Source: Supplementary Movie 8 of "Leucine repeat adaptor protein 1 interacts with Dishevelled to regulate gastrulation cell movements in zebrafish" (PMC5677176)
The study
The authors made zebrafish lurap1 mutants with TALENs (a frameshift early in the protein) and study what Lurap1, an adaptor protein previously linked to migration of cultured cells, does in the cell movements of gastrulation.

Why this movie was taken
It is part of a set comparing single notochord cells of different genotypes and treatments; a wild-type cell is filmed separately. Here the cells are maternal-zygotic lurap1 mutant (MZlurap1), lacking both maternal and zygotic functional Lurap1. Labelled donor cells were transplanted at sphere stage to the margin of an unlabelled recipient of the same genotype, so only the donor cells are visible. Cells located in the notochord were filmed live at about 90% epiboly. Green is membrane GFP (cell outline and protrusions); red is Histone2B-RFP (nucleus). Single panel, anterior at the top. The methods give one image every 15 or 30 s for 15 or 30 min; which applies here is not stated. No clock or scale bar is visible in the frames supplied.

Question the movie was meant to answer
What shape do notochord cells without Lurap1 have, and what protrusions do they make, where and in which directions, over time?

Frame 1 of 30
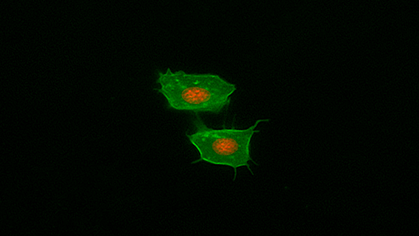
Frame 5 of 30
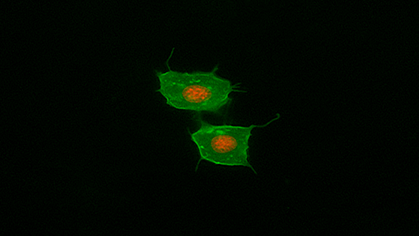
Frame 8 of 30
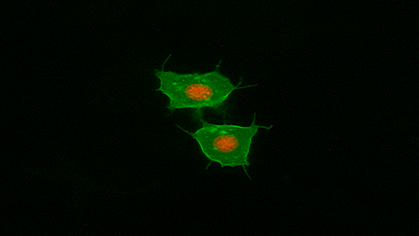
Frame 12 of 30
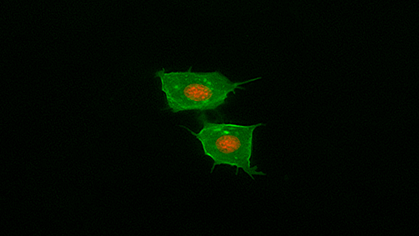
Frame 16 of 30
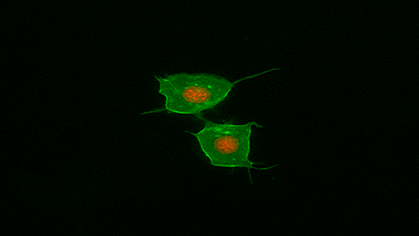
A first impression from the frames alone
Cell bodies become rounder while lateral filopodia become longer. Seen: the anterior cell falls from about 1.85 to 1.6-1.7 times as wide as long, and the posterior cell from about 1.5 to 1.2. Over the same period each makes a lateral filopodium that reaches about a cell width or a large fraction of one. Neither nucleus follows. Known: in wild-type chordamesoderm, mediolateral protrusion and elongation normally go together. Inference: without Lurap1, protrusion and its mediolateral bias may partly survive while traction or cortical tension fails to turn them into body elongation. That would place the defect in actomyosin coupling rather than in actin assembly, which fits Lurap1's reported link to MRCK and myosin 18A in cultured cells.

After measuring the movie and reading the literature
Mutant notochord cells round slightly, sprout long filopodia
In one movie, 2 of 2 zebrafish notochord cells lacking Lurap1 become somewhat less elongated and each grows one very long sideways filopodium, but most of the two changes fall at different times, and whether one causes the other or contractility is at fault was not tested.

During gastrulation, notochord cells normally lengthen across the embryo and put out protrusions at their two sides. The first reader saw two cells lacking Lurap1 round up while each grew a long sideways filopodium, and proposed that Lurap1 couples protrusion to contractile force. Three tests of that idea could not be run: there is no second mutant movie of this kind, no wild-type cell with an equally long filopodium, and no myosin or force signal.

The description holds in 2 of 2 cells. With protrusions removed, aspect ratio falls from 1.87 to 1.62 and from 1.46 to 1.25, at every threshold tried. Nuclei follow only slightly. The filopodia reach 65 and 73 pixels, about 0.9 and 1.2 cell widths. Two cautions: the anterior cell's lower margin sharpens, so part of its gain in height is probably optical; and the posterior cell's simple width-to-height ratio partly recovers.

The two changes are mostly not in step. The posterior cell finishes rounding by about frame 15, when its upper-right filopodium has retracted to about 15 pixels; shape then stays flat while the filopodium grows to 73. The anterior cell drops early as its filopodium starts, changes little during most of the growth, and drops again as the filopodium shortens. Frame-to-frame changes are uncorrelated in both. In favour of the first reader, filopodium length and aspect ratio are inversely related overall in the anterior cell (rho -0.55), but not in the posterior one (-0.10).

In other movies, one wild-type cell becomes more elongated (about 2.6 to 2.9). An Xdsh cell and one of two caJNK cells lose 0.16-0.18, an Xdd1 cell gains slightly, and a rescued mutant cell shows no change or a fall depending on threshold. Modest loss of elongation is therefore not special to Lurap1.

The paper already reports less elongated cells with unstable, very long filopodia and plots a ratio of about 1.6 versus 2.2, with some left-right bias of protrusions remaining. The trend over time was not found there. The MRCK/MYO18A idea appears in its Discussion as a possibility. Rescue of shape by lowering Dvl or JNK activity and the excess of filopodia suggest that protrusion control is itself disturbed.

I conclude that the observation is real but small, in two adjacent cells. Its most likely meaning, which is inference, is shape fluctuation in unstable, multipolar cells. The cause is untested, and a real progressive loss of elongation is not excluded.

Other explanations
1. First reader's version: Lurap1 loss spares protrusion but breaks actomyosin coupling to body elongation (about 10%). For: LRAP35a/Lurap1 joins MRCK and myosin 18A in cultured cells; the 1 WT cell elongates while the 2 mutant cells do not; anterior level correlation -0.55. Against: no myosin or tension readout; no step-by-step coupling; protrusion itself is abnormal (about 4.8 vs 1.5 filopodia per cell); elongation is restored by lowering Dvl or by dnJNK; caJNK in WT also gives multipolar, modestly elongated cells. Untested, not excluded.
2. Focus or tilt as main cause (about 12%). For: the anterior lower margin sharpens and its height gain depends on threshold; posterior edge sharpness also varies between frames (top gradient 31-87). Against: the AR fall survives thresholds 20-75 in both cells; nuclear area ends within about 2% of its start, though the posterior dips about 5% mid-movie; nuclear texture is steady. Probably contributes in the anterior cell; a z-stack would be needed to exclude it.
3. Progressive relaxation from tissue deformation, confinement, neighbour contact or photodamage (about 13%). For: same-sign change in 2 adjacent cells. Against: no bleaching seen (green rises about 10%, red stable). Unlabelled neighbours are invisible, so it is untested.

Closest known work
Nearest: PMC5677176 (source, opened): same genotype, reduced elongation and very long filopodia. Left as new: only that AR declined within one movie in 2 of 2 cells, mostly not in step with filopodium growth.
PMC5882663 (Gon4l, opened): axial mesoderm elongation and alignment at two times 90 min apart, WT vs mutants including kny; WT edge cells become highly aligned and elongated. Differs: tissue-level outlines, not individual filopodia, and another gene.
PMC6023614 (Pitx2c, opened): notochord cells stay cuboidal; protrusions counted in migrating mesendoderm; shape and protrusion not followed together in notochord cells.
PMC4913901 (filopodial-tension model, opened): filopodial pulling drives convergent extension in simulation and fails when weak relative to surface tension; theory, not measurement.
PMC7900500 (myosin-18 review, opened): LRAP35a links MRCK and myosin-18A for lamellar actomyosin; no gastrulation cell shape.
PMC2223072, PMC3793869, PMC7250581: search results only.

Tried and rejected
Automatic filopodium length over the joined mask: mixed the two cells' filopodia; all its correlations, including the strong posterior one (-0.87), were discarded and redone with separated regions. Lagged correlations: no consistent support. First Movie 15 segmentation covered part of the cell; redone, trend depends on threshold. Whole-pair segmentation of Movie 13 replaced by a two-cell split with an approximate shared boundary. The WT cell has a blurred halo, so its absolute AR depends on threshold, though the rise is present at 40, 50 and 70; its nuclear AR falls (1.72->1.59) as its body elongates, so a nucleus not following its body is not special to the mutant. Focus, bleaching, saturation and threshold checked. Not opened (limit of 5): Movies 9, 12, 14, 16-18.

